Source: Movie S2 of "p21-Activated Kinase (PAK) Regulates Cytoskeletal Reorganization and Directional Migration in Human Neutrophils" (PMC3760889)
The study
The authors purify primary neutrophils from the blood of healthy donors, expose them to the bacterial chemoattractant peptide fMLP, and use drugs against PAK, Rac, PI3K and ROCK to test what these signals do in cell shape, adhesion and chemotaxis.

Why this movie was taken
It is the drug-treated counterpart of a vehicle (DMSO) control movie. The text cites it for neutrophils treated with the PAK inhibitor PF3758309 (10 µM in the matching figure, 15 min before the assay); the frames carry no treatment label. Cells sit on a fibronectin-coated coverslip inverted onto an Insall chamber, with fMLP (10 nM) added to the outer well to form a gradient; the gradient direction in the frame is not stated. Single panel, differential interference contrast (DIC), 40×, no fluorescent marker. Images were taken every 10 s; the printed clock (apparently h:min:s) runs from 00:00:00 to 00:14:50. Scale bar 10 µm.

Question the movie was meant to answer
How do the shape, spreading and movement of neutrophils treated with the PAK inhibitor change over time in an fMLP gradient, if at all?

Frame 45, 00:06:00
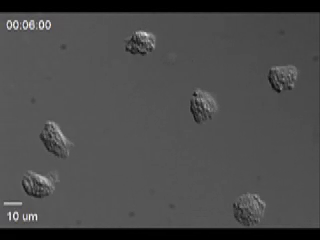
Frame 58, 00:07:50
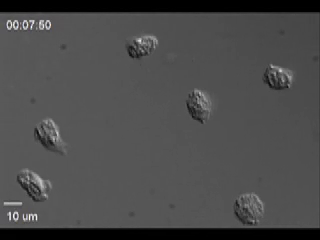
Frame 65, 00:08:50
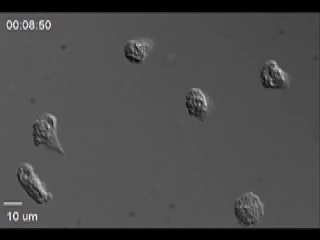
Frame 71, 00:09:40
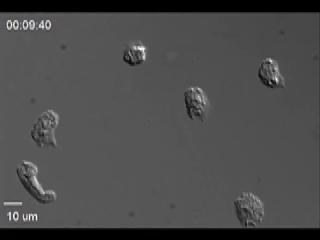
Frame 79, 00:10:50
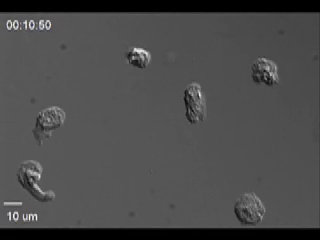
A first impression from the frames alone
Four slow cells turn their front-rear axis in the same rotational sense, at different times. Frames: the four cells first creep toward the left side of the field, then toward the top. The left cells turn at about 07:30-08:50, the central cell at about 09:00-09:40 and the right-edge cell only after about 10:50. The upper left and central cells go on turning toward the right. As displayed, all of this is clockwise. In the upper left cell the tail or veil swings from lower right (08:50) through lower left (11:50) to upper left (14:50). The bottom cell stays put, which argues against stage drift. The top cell does not follow this rule, and the lower left cell later adds a leftward lobe. The notes treated the turning as unstable polarity in one cell and the directional bias as weakened. A shared, staggered turn suggests either an external cue rotating or spreading across the field, or an intrinsic turning bias exposed when fronts are slow. Established knowledge: neutrophil-like HL-60 cells have been reported to polarise with a left-right bias relative to the nucleus-centrosome axis. Which explanation applies here is inference, and with only four cells chance is possible.

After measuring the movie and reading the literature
Four drugged neutrophils slowly swing round together, clockwise
In one movie of white blood cells given a PAK inhibitor, four of the five moving cells slowly curve from leftward to upward in the same rotational sense and, for about six minutes, in step; the cause (a shared outside cue, a turning habit of the cells, or chance) is untested.

First, what could not be tested: there is one treated movie, no gradient dye and no label for the cells' internal axis. The turn is seen; its cause is not.

Four of the five moving neutrophils follow an arc, left, then up, and one goes on to the right. They turn by -152, -152, -247 and -181 degrees after minute 2, clockwise as displayed, at every smoothing tried. Gained and lost area give the same swing, and rear veils and tails are seen to move accordingly. Exceptions count: the fifth cell crawls down without turning, the lower left cell's tail stays planted and its front swings back at the end, and a sixth cell is still. Debris is fixed.

The reader's 'at different times' is not supported for the main turn. From minute 3 to 9 the four headings rotate in step (R 0.97-0.99) and only then fan out. Against randomly rotated and mirrored copies of the same tracks this alignment is unusual (p=0.0006 for the best four, 0.014 for all five), but the window was chosen after looking, and late alignment is not unusual (p=0.16). Shared sense alone is not significant (p=0.125, or 0.375 for four of five).

A shared outside cue explains alignment most simply. The paper draws fMLP as higher at the top, three of four cells end near up, and control cells drift up and right while turning both ways. But one test came out against plain steering up a fixed gradient: the four cells turn at about -12 to -14 degrees per minute heading left, still -12.8 heading up, and -18.5 heading right. They do not slow on arrival. A cue that itself rotates while the gradient forms would fit, and so would an intrinsic turning bias following a common leftward start. I put the outside cue at about 50%, chance 25%, intrinsic bias about 15-18%. The orientation of this field is inferred, since it is not the one in Fig. 4C.

The source calls such cells randomly migrating and gives no turning analysis; Fig. 4A drops time. The nearest paper opened, PMC10553818, shows neutrophil-like cells turning continuously toward a local stimulus. What remains new is narrow: in one field, four drugged cells described as random rotate together. More treated fields, with a dye-marked and reversed gradient, would decide between cue and handedness.

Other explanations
1. Chance, about 25%. For: 4 of 5 cells, one field, pattern picked after viewing; same-sense sign tests 0.125 and 0.375; late alignment p=0.16. Against: early alignment p=0.0006-0.014. 
2. Intrinsic clockwise bias, acting after a common leftward start, about 18%. For: turning rate is nearly independent of heading; 4 of 4 curling cells share a sense; one passes well beyond up. A shared start plus equal turning rates would also give the alignment, so synchrony does not exclude this. Against: it needs a separate cause for the shared start; the top cell does not turn; the lower left cell turns back at the end; control turns both ways. True handedness is unknown because of the inverted coverslip and possible image flips. 
3. Flow or mechanical disturbance after refilling, about 6%. For: Methods aspirate and refill the outer well, and the early heading is shared. Against: debris is still, and the bottom and top cells do not follow. Flow cannot be measured here. 
4. Drift, DIC shadow or segmentation, about 1% for the late turn: specks are fixed and tails visibly swing. Faint rear veils left out of the mask may exaggerate early leftward movement.

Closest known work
Nearest: PMC10553818 (passages opened). HL-60 cells turn continuously toward local PI3K stimulation, clockwise or counterclockwise depending on the lit edge, and make U-turns. Same: gradual steering by an external cue. Differs: cell line, light instead of fMLP, no PAK inhibitor. Left as new: only that four PAK-inhibited primary neutrophils in one field co-rotate in step while the source calls such cells random. 
PMC8595366 (passages opened): polarised neutrophils often steer the original front in a U-turn; work done in HL-60 cells in 1D channels. 
PMC3760889 (source, opened): slow, random migration; no turning analysis. 
PMC3001854 (passages opened): Insall chamber gradients shown from 1 to 24 h, so the first 15 min are not characterised there. 
PMC5625764 (passages opened): Gbetagamma-PAK1-alphaPIX complex; GIT2 loss reduces directional persistence. 
PMC6527183 (opened, no mention of HL-60 or neutrophil) and PMC10942803 (opening only): chirality of endothelial cells and myoblasts. The HL-60 left-right bias quoted by the first reader was not retrieved, so it is a lead only.

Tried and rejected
Drift, duplicate frames, smoothing choice and centroid-only bias do not explain the turn. The control recovers turns in both senses, so the method is not forced clockwise; two control cells that touch near 8-9 min were re-joined by hand. Matching S2 to the Fig. 4C PF field failed. Simple steering to a fixed upward gradient was tested by turning rate against heading: rate does not fall near up, which counts against it. That 75% of turning samples point toward up (79% toward 60 deg) is not independent evidence, since cells starting left and turning clockwise give it automatically; the control gives only 48-50%. A check failed on a number-type error and was rerun as a check.

